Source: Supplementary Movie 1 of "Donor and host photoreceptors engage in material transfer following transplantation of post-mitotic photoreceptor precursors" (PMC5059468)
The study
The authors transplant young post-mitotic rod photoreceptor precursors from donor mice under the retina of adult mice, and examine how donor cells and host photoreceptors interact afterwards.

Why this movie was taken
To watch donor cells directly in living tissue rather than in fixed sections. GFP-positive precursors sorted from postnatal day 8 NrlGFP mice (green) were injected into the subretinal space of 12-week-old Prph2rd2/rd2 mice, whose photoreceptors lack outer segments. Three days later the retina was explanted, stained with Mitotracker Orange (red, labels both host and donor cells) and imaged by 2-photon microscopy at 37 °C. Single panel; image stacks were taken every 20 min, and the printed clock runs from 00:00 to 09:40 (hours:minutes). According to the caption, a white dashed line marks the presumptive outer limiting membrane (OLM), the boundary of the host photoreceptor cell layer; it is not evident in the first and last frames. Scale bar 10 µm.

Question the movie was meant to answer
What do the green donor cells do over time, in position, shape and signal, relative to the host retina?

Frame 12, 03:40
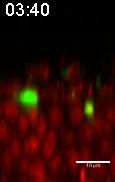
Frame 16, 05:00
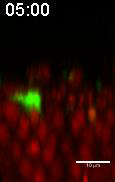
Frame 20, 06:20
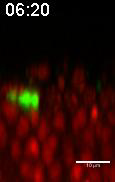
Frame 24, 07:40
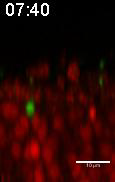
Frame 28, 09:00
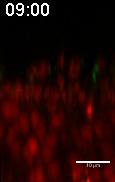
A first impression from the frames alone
A donor profile changes from GFP-positive to Mitotracker-positive in place and then persists for hours. Seen: the compact body is almost purely GFP-positive at 02:40-03:00, mixed at 03:20-05:00 and Mitotracker-only by about 06:00. It brightens at 06:20 and stays brighter than its neighbours to 09:40, while most host cells dim. It keeps its place and narrow shape throughout. Known: soluble GFP can leak from a permeabilised cell, while thiol-reactive dye can stay bound. Inference: this may be a shrunken, dying donor that has lost its GFP identity but remains lodged at the host border for over three hours without being cleared. If so, counting GFP-positive cells would miss retained donor corpses. A dye-rich host cell or phagocyte entering the plane, or a phagocyte that engulfed the donor, would look similar.

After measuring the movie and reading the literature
One donor rod loses green, leaves red remnant
One of the two transplanted rods in this movie lost its green protein with a half-time of about half an hour and left a small red-dyed body near the same spot for hours; the paper's figure legend already reports the red outlasting the green, and whether the cell died was not tested.

What cannot be tested comes first. The movie has no membrane dye, caspase reporter, nuclear donor tag or labelled phagocyte, and only one side view. Death of the donor is therefore untested. The event occurs in one of two donors.

The right-hand donor rod drops to the level of the outermost host cell bodies at about 02:00. Its green is clipped until about 03:00, then falls from 252 to 12 by 06:00, half-time about 28 minutes. The left donor stays clipped meanwhile, so bleaching of the whole field is not the cause. Red at the site goes from level with its surroundings at 03:00 to twice them at 03:40 and five to six times at the end. Against host cell peaks the body is only equal at 03:20 and 2.3 times at the end; most late contrast is host dimming, and the step at 06:20 is partly global. The body is about 1.8 by 3.2 µm, smaller than host somata.

Is it one object? Green and red centroids lie within 1.7 pixels of each other over eight frames and move right together by about six pixels, also after correcting for spill; host tissue moves at most one pixel sideways. The vertical movement is shared with the tissue and adds nothing. This favours one body, without excluding a swap along the unseen axis.

Results against the reading: the left donor also loses green but leaves no comparable red body, with local excess 20-42 against 123-158. Red gain continues after the width has settled, so shrinkage alone does not explain it. The body also shifts by about 2 µm, so 'keeps its place' is approximate.

A shrunken, dying donor that leaked GFP and kept bound dye is the best guess, at about one in two. In a carcinoma line GFP loss goes with membrane damage, and the paper cites a 26 h GFP half-life. A separate red body revealed as the donor leaves the plane, engulfment, or a living cell without GFP remain open. No failure of clearance can be claimed beyond 3.7 hours in an explant.

The source paper shows this same cell in Fig. 1c, and its legend says Mitotracker persisted in the absence of GFP. Results and Discussion use the movie for migration and do not discuss death or shrinkage of this cell. The observation is thus already in print. What remains is a modest caution about one illustrated cell, checkable from the original stacks and with a viability marker.

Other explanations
1. Donor leaves the plane while a separate red body is revealed or enters (about 22%). For: single side view, 20-min gaps; the left donor's profile jumps and vanishes. Hosts were near red saturation early, so absence of a compact red body at the site in frames 1-6 (local excess 44-58) is weak evidence. Against: co-location over 8 frames and shared x shift, smooth red rise.
2. Engulfed donor, GFP quenched or degraded, dye accumulating (about 14%). For: fast GFP loss, continuing red gain; corpse reporters change within about 2 h of uptake in another system. Against: no larger enclosing red cell seen; phagocytes unlabelled. The paper's CD45 test covers GFP+/DsRed+ cells at 5-6 weeks, not this body.
3. Living donor that lost GFP by bleaching, reduced expression or transfer to host while keeping mitochondria (about 10%). Against: too fast for turnover, other donor not bleached, small size. No host cell seen turning green beside it (visual impression).
4. Display artefact, clipping or green-red subtraction (about 4% as whole cause). For: red appears just as green leaves clipping. Against: red p90 of 141-154 under clipped green in frames 1-4, and no reciprocal red rise as the left donor fades (max 72, 62, 55, 56 in frames 22-25).

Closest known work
Nearest: PMC5059468 (opened, source), same cell and same event in Fig. 1c and legend; it reads it as migration with GFP loss. Left as new: the time course, the size, the 1-of-2 count and an untested death reading.
PMC6100089 (opened, keyword passages): in a carcinoma line, GFP loss goes with membrane damage rather than early apoptosis; no retained Mitotracker remnant.
PMC7612538 (opened, keyword passages): live reporters of corpses in phagocytes; bears on rival 2; other tissue.
PMC5059459 and PMC5141374 (opened, keyword passages): label transfer between donor and host photoreceptors; no live dying donor in those passages.
PMC8666713 (opened, keyword search): retinal explant tracking; no match for the terms.
PMC4553390, PMC4958518 (listed only, not opened): clearance of dying neurons or photoreceptors by microglia.

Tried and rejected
Field-wide bleaching or gain change: rejected for the GFP loss. Red-to-green spill as the reason for co-movement: rejected, correlation holds after correction. Tissue drift: accounts for y, not for the rightward x shift. An earlier cumulative registration gave -0.3 to -1.6 px in x and whole-field gave +0.5 to +1.2; they differ in sign but both are far below 5.5-6.7 px. Registration near the body is weak late (correlation 0.22-0.8), so the return leftward after 07:00 is not interpreted. Channel subtraction: no red rise in the fading left donor. Discrete red jump at 06:20: not upheld. Shrinkage alone as the source of red gain: not sufficient. Second instance: not found. Pre-existing red body: none seen in frames 1-6, but early host saturation makes this weak. Literature searches for dye retention in dying cells and live donor-rod death: no direct match in title/abstract search.

